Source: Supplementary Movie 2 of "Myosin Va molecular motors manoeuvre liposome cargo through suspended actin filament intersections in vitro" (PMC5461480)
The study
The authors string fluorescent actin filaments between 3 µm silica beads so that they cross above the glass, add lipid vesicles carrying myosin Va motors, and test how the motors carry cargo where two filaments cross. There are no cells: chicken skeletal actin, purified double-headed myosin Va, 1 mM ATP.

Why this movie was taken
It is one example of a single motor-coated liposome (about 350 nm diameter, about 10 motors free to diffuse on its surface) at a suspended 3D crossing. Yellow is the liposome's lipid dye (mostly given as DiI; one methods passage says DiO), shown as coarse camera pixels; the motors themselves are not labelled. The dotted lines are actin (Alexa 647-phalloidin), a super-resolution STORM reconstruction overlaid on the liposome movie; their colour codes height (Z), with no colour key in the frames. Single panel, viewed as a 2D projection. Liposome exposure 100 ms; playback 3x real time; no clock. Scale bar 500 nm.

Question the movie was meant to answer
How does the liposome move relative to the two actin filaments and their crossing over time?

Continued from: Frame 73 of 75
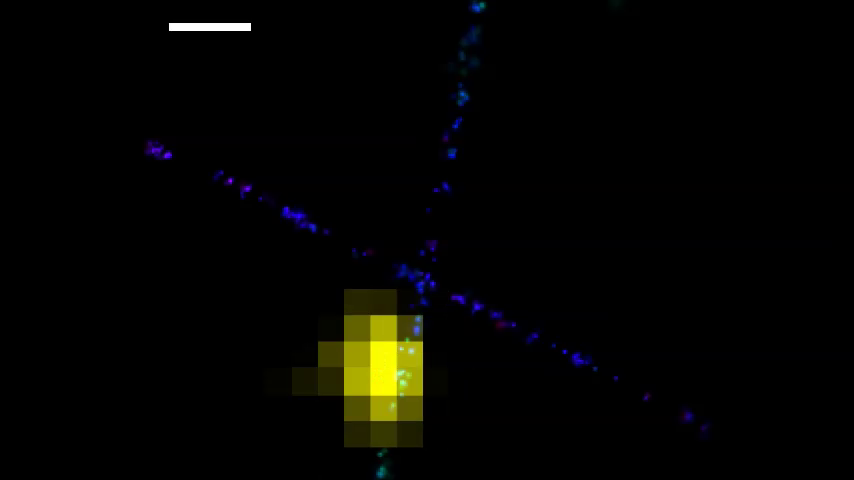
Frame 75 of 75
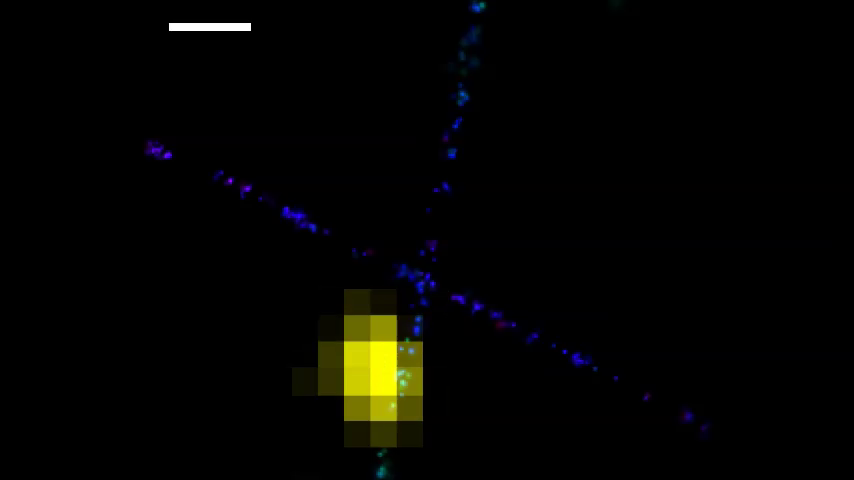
The liposome's sideways swing has nearly ended, and its remaining myosin Va attachments hold it in a new position. Over these two intervals the centre of its lipid signal shifts only about 20-30 nm farther from the steeper filament and a similar amount down the lower arm, leaving the vesicle about 165 nm off the track. This steadiness tempers my idea of broadly loosened attachments: the team more probably rearranged, perhaps by losing one tether, and several motors may still grip the filament. The lipid signal stays longer along the track than it was during the hold, which fits a vesicle rocking or stretched on its new attachments. The faint lipid extension fades and partly returns, so it gives little support for a membrane tube.

The swing has widened the projected gap to the first filament to about 0.4 µm, making a tether there very unlikely. If such a tether had caused the stall, stepping should have resumed; the small advance here is less than one 36 nm step, and two intervals are too short to tell.

The movie therefore ends with the liposome bound about 0.6 µm beyond the crossing on its new filament, after a directed run, a pause and an incomplete turn. This filament's polarity remains unsettled.

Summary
Myosin Va motors, free to diffuse over a fluid liposome, convert ATP hydrolysis into steps along suspended actin. At a crossing, the team could grip both filaments at once. With no clock, times are in frames; back-to-back 100 ms exposures would make the movie about 7.5 s, but the true interval is unknown.

In frames 1-13, the team carried its cargo about 1.1 µm along the shallower filament, on average about 95 nm per frame. Forward motion stopped just short of the crossing (about frames 16-20), probably as the steeper filament was engaged, while the liposome slid sideways toward that filament's lower arm. It then moved down this arm (about frames 20-25) and held about 0.3 µm from the crossing to frame 36. From there to frame 71 it crept about 175 nm farther, near a twentieth of its earlier pace. During the creep it shifted about 80 nm across the track toward the arrival arm (frames 44-46) and stayed there. In frames 71-73 it swung about 0.23 µm across the filament to the onward-arm side, and was held there at frame 75.

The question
The liposome approached along the shallower filament, paused at the crossing and moved onto one arm of the steeper filament instead of going straight. It then nearly stalled 0.3-0.5 µm beyond the crossing and finally swung sideways. The movie answers the question partly. The approach (frames 1-13), pause (16-20) and change of direction (20-25) are clear in projection. Calling it a completed turn is not secure, because no sustained run followed. A tug-of-war fits the pause, and simulations of myosin V cargo at crossings produce one when motors bind both filaments (PMC3573032), but unlabelled motors cannot show which filament they held. Motion in depth is also hidden. The approach suggests that the first filament's barbed end lies beyond the crossing. The creep down the lower arm modestly favours a barbed end there, but the second filament's polarity remains unsettled.

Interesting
1. The near-stall outlasted the pause at the crossing and continued as the projected gap to the first filament widened from about 0.1 to 0.3 µm. A long tether, flexing actin, an inactive motor or a blocked track could explain it. In the paper's companion movie of a liposome going straight, holds last only a few frames. The stall is well supported; its cause is not. The creep could include stage drift, although the liposome was still in frames 27-36. Cutting the first filament with a laser, or labelling motors, would separate these.

2. The late swing reversed the lean gained at frames 44-46, so it could be release of a tether toward the arrival arm, after which the liposome pivoted on the remaining motors. Its signal also lengthened along the track, which a pure stage shift would not produce. Confidence is moderate in the swing, low in its cause. Fiducial beads and simultaneous imaging of actin and motors at higher speed would test this.

3. The liposome slowed where the lower arm's height code changes. Local tilt, or an unseen binding partner, might hinder stepping. This is a guess from one coincidence, and the code has no key. Tracking many liposomes in 3D on single tilted filaments of known polarity, without crossings, would test it.

